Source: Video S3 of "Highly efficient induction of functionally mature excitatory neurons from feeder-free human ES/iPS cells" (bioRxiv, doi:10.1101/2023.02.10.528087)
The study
The authors develop a protocol for turning human ES/iPS cells, grown without feeder cells, into cortical excitatory neurons in flat culture, and test the properties of the resulting cells. Progenitors are dissociated and replated on day 15 of differentiation.

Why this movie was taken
It is one of four calcium recordings made at different ages after replating (7, 21, 36 and 94 days); the file name and text identify this one as day 15+36. The cells are loaded with the calcium dye Fluo-8 (shown in grey, brighter when calcium rises). Hoechst was also added, but recording used the GFP filter. The line is probably 201B7, from a healthy control, and the culture is probably without drug; neither is stated for this file. Single panel, widefield fluorescence on an inverted microscope with an EMCCD camera, one frame every 0.75 s for 2 min (161 frames). No clock or scale bar; scale not given.

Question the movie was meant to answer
Does calcium change over time in these cells at this age, in which cells, and how do the changes in different cells relate in time?

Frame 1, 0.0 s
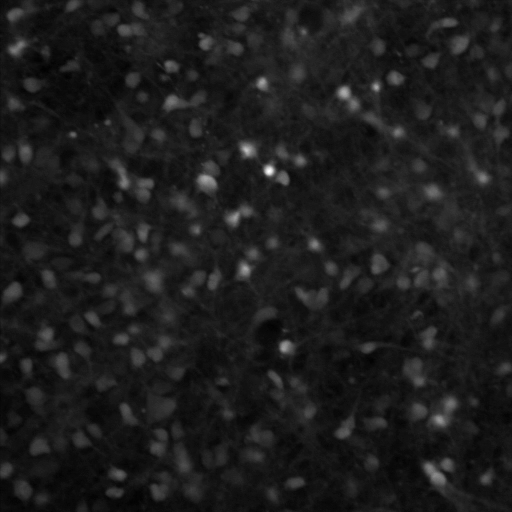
This culture is a dense sheet of human cortical neurons, probably mixed with some remaining progenitors or glia, 36 days after replating. Somata, many round or teardrop-shaped, lie at several depths among a faint mesh of neurites, and a few cells show a tapering process. A resting neuron holds cytosolic calcium near 100 nM using pumps and exchangers. When it fires, voltage-gated channels (and, where synapses are active, some glutamate receptors) let calcium in, and Fluo-8 brightens within a fraction of a second, then fades over seconds as calcium is cleared. At one frame per 0.75 s, the dye reports bursts better than single spikes. Slower rises could instead come from internal stores in progenitors or glia. The recording tests whether these cells are spontaneously active, and whether they act alone or together, as neurons do once excitatory synapses link them.

At this moment most somata are dim to moderate, with a scattered minority much brighter, including several small round ones. That pattern gives no sign of a culture-wide calcium rise, but one frame cannot exclude it. The bright cells may be mid-transient, or may simply hold more dye, be thicker, or be unhealthy with chronically high calcium; only change over time will separate these.

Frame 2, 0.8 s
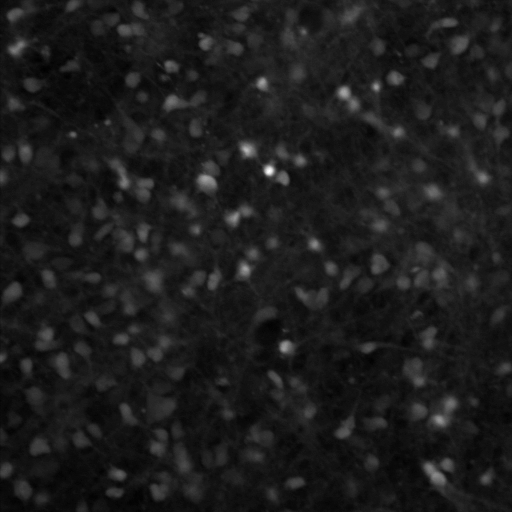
One cell, probably a neuron, has begun to gain calcium. A soma that was barely distinguishable from the neuropil brightens by about 55% within a single 0.75 s interval, becoming a smooth oval between two blurred, moderately bright neighbours in the sparse area right of centre. A rise this quick, filling the whole cell body, fits a short burst of action potentials opening voltage-gated calcium channels better than the slower store release typical of progenitors or glia. A fast store-driven rise remains possible until its decay is seen. Because it starts just as recording begins, a response to the excitation light is also possible.

Its immediate neighbours change by only a few percent, and the surrounding mesh of neurites dims slightly, by about 3%, so this interval holds no culture-wide rise. Whether the cell fired on its own or was driven by a synaptic input cannot be told from one event.

Most of the bright, small round cells hold steady, which favours heavier dye loading, thickness or chronically high calcium. One small round cell in the upper right has dimmed slightly and may be clearing calcium from an earlier event.

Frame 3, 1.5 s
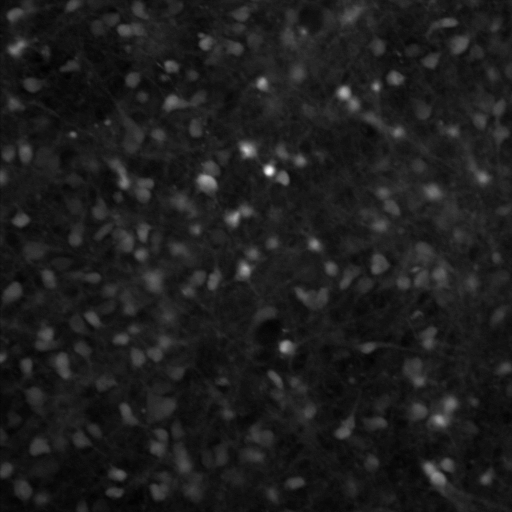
The culture shows a first hint of shared activity. In this one interval the neurite mesh brightens by about 4% across the whole field, and its more distinct long processes by about 7%, while most somata change by only about 1%. A flicker of the lamp would scale every cell alike, so this unevenness fits a brief network burst in which many neurites admit calcium together, probably through voltage-gated channels driven by synaptic input. Scattered somata also gain about 4%, so they may belong to the same ensemble. One pulse is too small to be sure of.

The oval soma right of centre is still gaining calcium, by about another fifth, far more than the mesh. Its rise spans at least two intervals, so a single very brief burst fits less well than continued firing. Slower store release, including in a glial cell or progenitor, becomes a somewhat stronger alternative, and the decay should help separate them. Its adjacent somata do not follow, which argues against a local calcium wave spreading from it.

The small round cell in the upper right dims by about a tenth, as if clearing an earlier transient. Most other bright, small cells stay steady.

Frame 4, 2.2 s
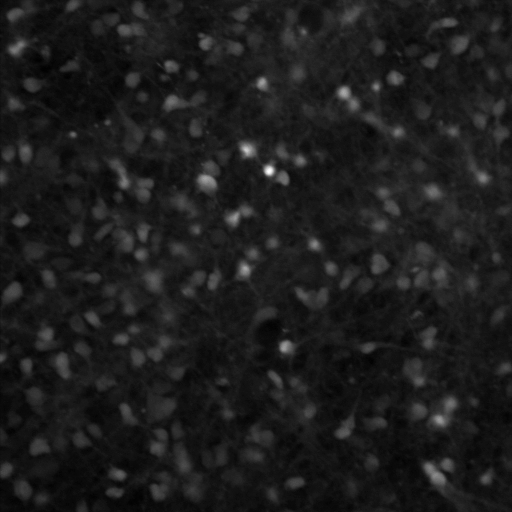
The oval soma right of centre is approaching a plateau. It gains only about 6% more, each step smaller than the last, so calcium entry or release is now nearly balanced by removal through pumps and exchangers. A neuron near the peak of a burst would look like this, with continued spiking or slow clearance, further slowed by the dye's own calcium buffering, holding the level up. A store-driven plateau, or a leak in a damaged cell, would look the same, so the decay remains the test. Its neighbours still do not follow.

The faint pulse that swept the neurite mesh at 1.5 s is already fading, down about 3% across the field and about 5% in the longer processes. Fast clearance suits thin neurites, whose large surface relative to volume lets membrane pumps and exchangers empty them quickly, and a small calcium load from only a few spikes would also clear fast.

The small round cell in the upper right continues to dim, now nearly a fifth below its starting level, and fits the falling phase of a transient. Most other somata are nearly unchanged.

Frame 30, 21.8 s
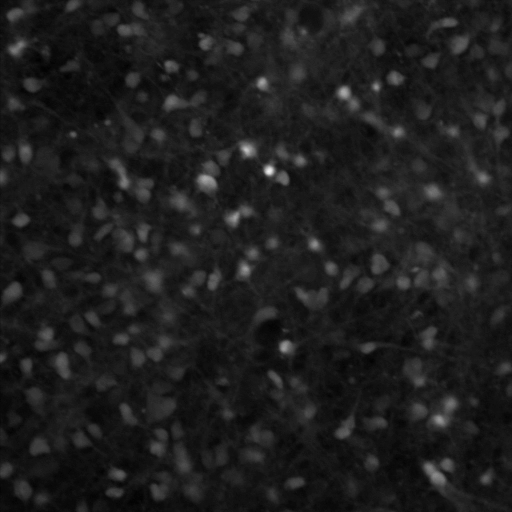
Two kinds of activity run side by side. Across the whole field, the neurite mesh and a subset of somata have brightened together in small pulses, about nine of them since 2.2 s, usually 2.25 s apart. One begins now, lifting the mesh by about 5% and the longer processes by about 8%. Each rises within one frame in both halves of the field and fades over the next two, as expected of repeated network bursts with few spikes per cell.

Separately, single cells make larger transients. A soma in the left half nearly doubled its brightness between 3.8 and 8 s, then cleared over about 15 s. The small round cell in the upper right fell to a low baseline by 17 s and fired at 18 s, its signal more than doubling, so it was indeed between transients at the start. A small teardrop soma, between the large bright pair and the bright cell up and to their right, jumps by half in this interval. Its onset coincides with a pulse, but pulses begin in about a third of all frames, so one match may be chance.

The first responder has held its plateau without a break or a visible ripple. A single burst decaying over seconds is unlikely; sustained firing, store release or failing calcium control fit better.

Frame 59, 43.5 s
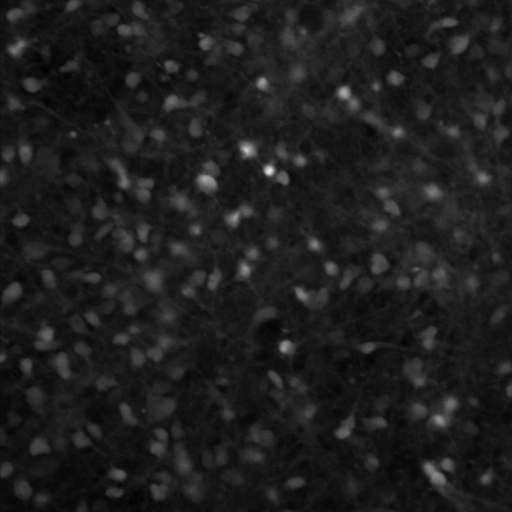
Individual cells are raising and clearing calcium on their own schedules beneath the shared rhythm. The left-hand cell of the V-shaped pair just above the dark round gap is firing now, probably in a burst: its soma was near baseline at 42.0 s, jumped by about a third at 42.8 s and rose further at 43.5 s, so entry or release is still outpacing clearance. Its touching partner does not follow, which argues against strong gap-junction coupling between them. The jump began while the neurite mesh was at a trough, so it does not look triggered by a network pulse.

The field-wide pulses go on, about eight since 21.8 s, including one now that lifts the mesh by 4% and the long processes by 7%.

Other cells have cleared their calcium. The teardrop soma peaked at 22.5 s and was back at baseline within about 12 s, fitting a finite transient. The small round cell in the upper right fell to baseline, fired again at 36.8 s and is decaying now. Two firings about 19 s apart show that its elevations are repeated transients rather than static dye loading. A blurred soma above the central open patch is dimming in one of many small sawtooth cycles, probably repeated brief bursts. The first responder still holds its plateau.

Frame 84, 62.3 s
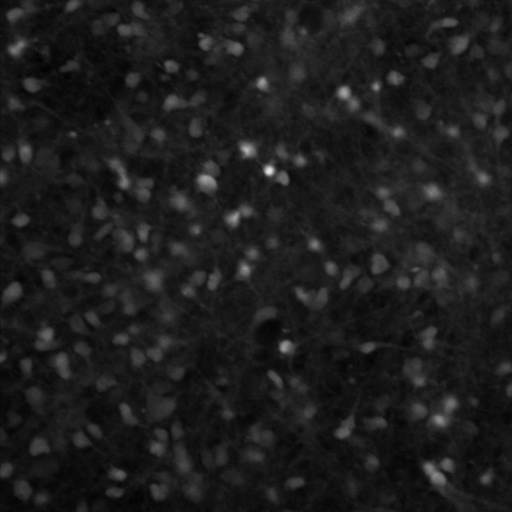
The neuron that was firing at 43.5 s has restored its calcium. The left-hand soma of the V-shaped pair decayed over about 10 s and was close to its earlier level by about 54 s, while its partner never rose. A rapid onset with a smooth, slower fall supports a finite burst followed by clearance through pumps and exchangers.

Other cells fired in turn. An oval soma near the upper edge, the right-hand one of a close pair, began to rise at about 52 s, gained some 70% over 3 s, and is now declining so slowly that it is still far above baseline. That long tail could reflect continuing spikes, slow store release or weak clearance. The small round cell in the upper right fired at about 49 s and again at 60 s, the second time before it had returned to baseline, and is already fading. Its onsets and the oval soma's are seconds apart, so neither looks driven by the other.

The shared pulses continue, about nine since 43.5 s, with a weaker one now, about 3% in the mesh and 4% in the long processes. They rise almost together everywhere, whereas the large transients remain private to single cells. The first responder keeps its plateau.

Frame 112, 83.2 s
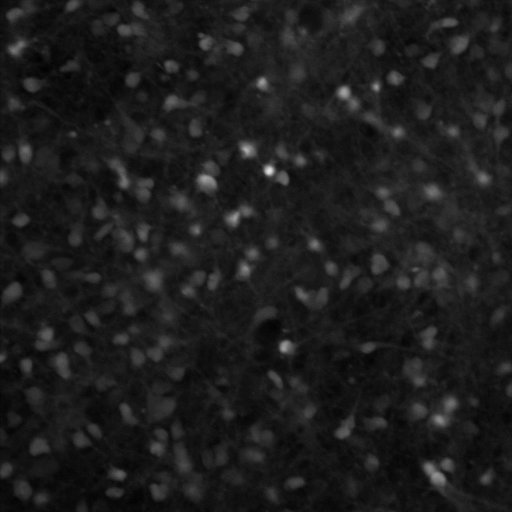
The small round cell in the upper right has fired again, which makes it the best candidate here for a repeatedly bursting neuron. After its 60 s event it fired at about 67 s, cleared to a low baseline by 81.8 s, then nearly doubled its signal within one interval and peaked at 83.2 s. A process below the soma brightens with each event. Across its events the process reaches its peak slightly sooner and decays faster, with a time constant of roughly 4-5 s against 5.5-7 s in the soma, as expected if a thin neurite clears calcium faster than the cell body. Repeated abrupt rises from a low baseline fit bursts through voltage-gated channels better than slow store release. Intrinsic pacemaking or intermittent synaptic input could set the timing.

The bright pair just beside it shows no transient of this kind, so the large event is private. The brighter member does carry the small field-wide pulses, about 3% each, so the two cells differ in how they engage the network. Those pulses continue, about eight since 62.3 s, with one now. The oval soma near the upper edge is still declining, consistent with slow clearance. The first responder holds its plateau.

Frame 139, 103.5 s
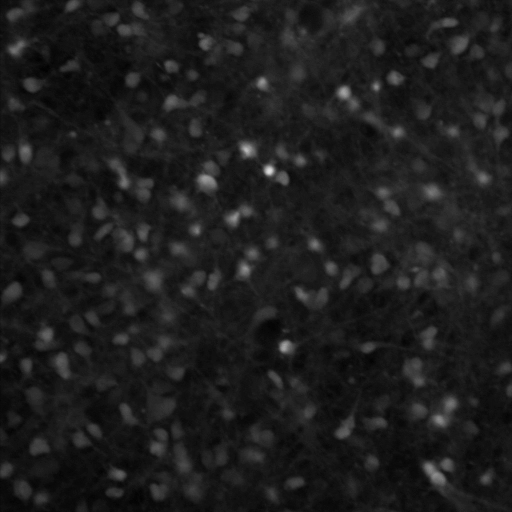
The small round cell in the upper right is on the falling side of another burst. It returned to baseline after 83.2 s, stayed quiet until about 100.5 s, fired at 101.3 s, peaked at 102 to 102.8 s and is only starting to fade now, its process bright with it. The pause of about 19 s, against 7 to 8 s between two earlier bursts, shows an irregular rhythm.

Other cells fired once. A soma in the upper left doubled its brightness from 90.8 to 94.5 s and has since lost most of that gain, a finite transient. The soma beside the large bright cell in the upper right corner stepped up at about 95 to 97 s and keeps creeping upward, which fits sustained firing or slow store release better than one burst. A spindle-shaped soma in the left half rose at about 99 s and is near its peak. These onsets are staggered by seconds. The oval soma near the upper edge has finally returned to about its original level, some 45 s after its peak.

Beneath them the shared pulses continue, about ten since 83.2 s, with one now lifting the mesh by 4% and the long processes by 7%. The first responder persists unbroken and without ripple, so repeated separate bursts are unlikely there.

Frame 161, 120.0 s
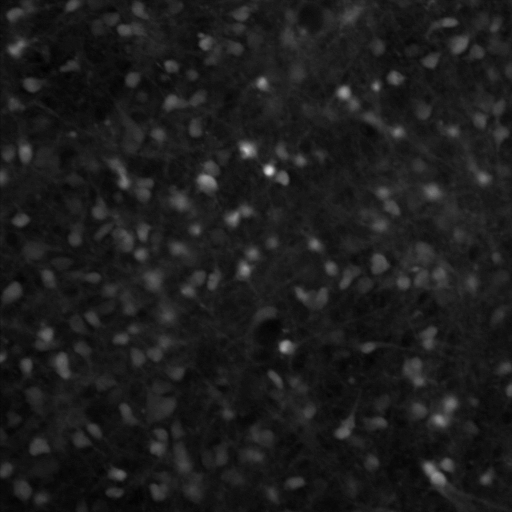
The culture ends the recording in the two modes it has run throughout: large transients private to single cells, and small pulses shared across the neurites. In the left half, the soma that made the large early transient fired again, rising by about three quarters between 105.8 and 108.8 s and now almost cleared, about 100 s after its first. A spindle-shaped soma nearby has dimmed by about a quarter. Its neighbours are mostly steady, so this fits calcium removal by pumps and exchangers better than bleaching, which should affect the whole sheet. A deeper, blurred soma below has climbed for about 15 s to roughly a third above its earlier level. So slow a ramp suggests accumulating bursts or store release. The small round cell in the upper right fired at 115.5 s, and the upper-left soma has faded to near baseline.

The shared pulses persist, about seven since 103.5 s. Many somata outside them barely change, but some of the brightest cells do carry them, including the lower, larger cell of the bright pair. Part of this population is therefore probably linked by working excitatory synapses, yet the link is too weak, or the bursts too brief, to recruit every cell. Cell identity remains an inference.

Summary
This culture is a dense sheet of human cortical cells, probably mostly neurons, in which two kinds of calcium activity coexist. Scattered cells make large private transients: about 33 of 246 measurable somata show at least one of 20% or more. Spiking probably opens voltage-gated channels, and pumps and exchangers then restore the baseline. A left-half soma fires near 4 and 106 s, the teardrop soma at 21.8 s, the left cell of the V-shaped pair at 42.8 s, an oval soma near the upper edge at 52 s and an upper-left soma at 91 s. The small upper-right cell starts the movie already decaying, then fires near 18, 37, 49, 60, 67, 82, 101 and 115 s.

Beneath these, the neurite mesh brightens across the whole field about 52 times, usually every 2.25 s. Each pulse is small, typically 4% in the mesh and about 7% in the longer processes, rises within a frame and fades in the next two.

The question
Yes, calcium changes at this age, and the relation between cells is mixed. The large transients are asynchronous: touching or nearby cells stay level, and only three of the upper-right cell's eight onsets coincide with a shared pulse, about what chance predicts. The small pulses are synchronous: the two halves of the field begin them in the same frame in 51 of 53 cases. About 82 somata join in above their surrounding mesh, against none or one when the pulse times are shifted.

Lamp flicker is unlikely, because it would scale every cell alike, whereas most somata and static debris change far less than the neurites. The pulses fit brief network bursts. The group's other recordings place this in order: no comparable field-wide pulses at day 15+7 or 15+21, and about eleven much larger, field-wide bursts at day 15+94. Each age is one field, so this is suggestive.

In other human cortical cultures, activity was mostly individual 16 days after dissociation and synchronised alongside individual firing at 30 days, with synchrony blocked by the AMPA/kainate blocker CNQX [PMC6739638]. Blocking AMPA and NMDA receptors abolished synchrony in another study but left asynchronous transients [PMC4582178]. The same split is likely here but untested. The frame interval is long relative to the pulses, so their true rate could be higher, and cell identity is unproven.

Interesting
The shared pulses are clearer in processes than in most somata. A few synaptically driven spikes may load thin neurites more visibly than cell bodies, or the synchronous neurons may lie partly out of focus. I am confident of the synchrony, less so of the mechanism. Faster imaging with CNQX and APV, then tetrodotoxin, would separate synaptic bursting from other causes.

The upper-right cell fires at irregular intervals of roughly 7 to 19 s, largely independent of the pulses. This could be intrinsic pacemaking or input from cells out of view; the same blockers would tell. Its process rises slightly sooner and decays faster than its soma, as expected of a thin neurite with a high surface-to-volume ratio. Confidence is moderate, because blur contributes.

The first responder roughly doubles its brightness over about 4 s, with a time constant near 1 s, then holds an unbroken plateau to the end, losing under a tenth, perhaps partly by bleaching. Active cells show sawtooth steps; it shows none. Separate bursts are therefore unlikely, leaving fast tonic firing, store release or failing calcium control, possibly triggered by the light since it starts with recording. Patch recording, a ratiometric dye and a viability stain would tell.

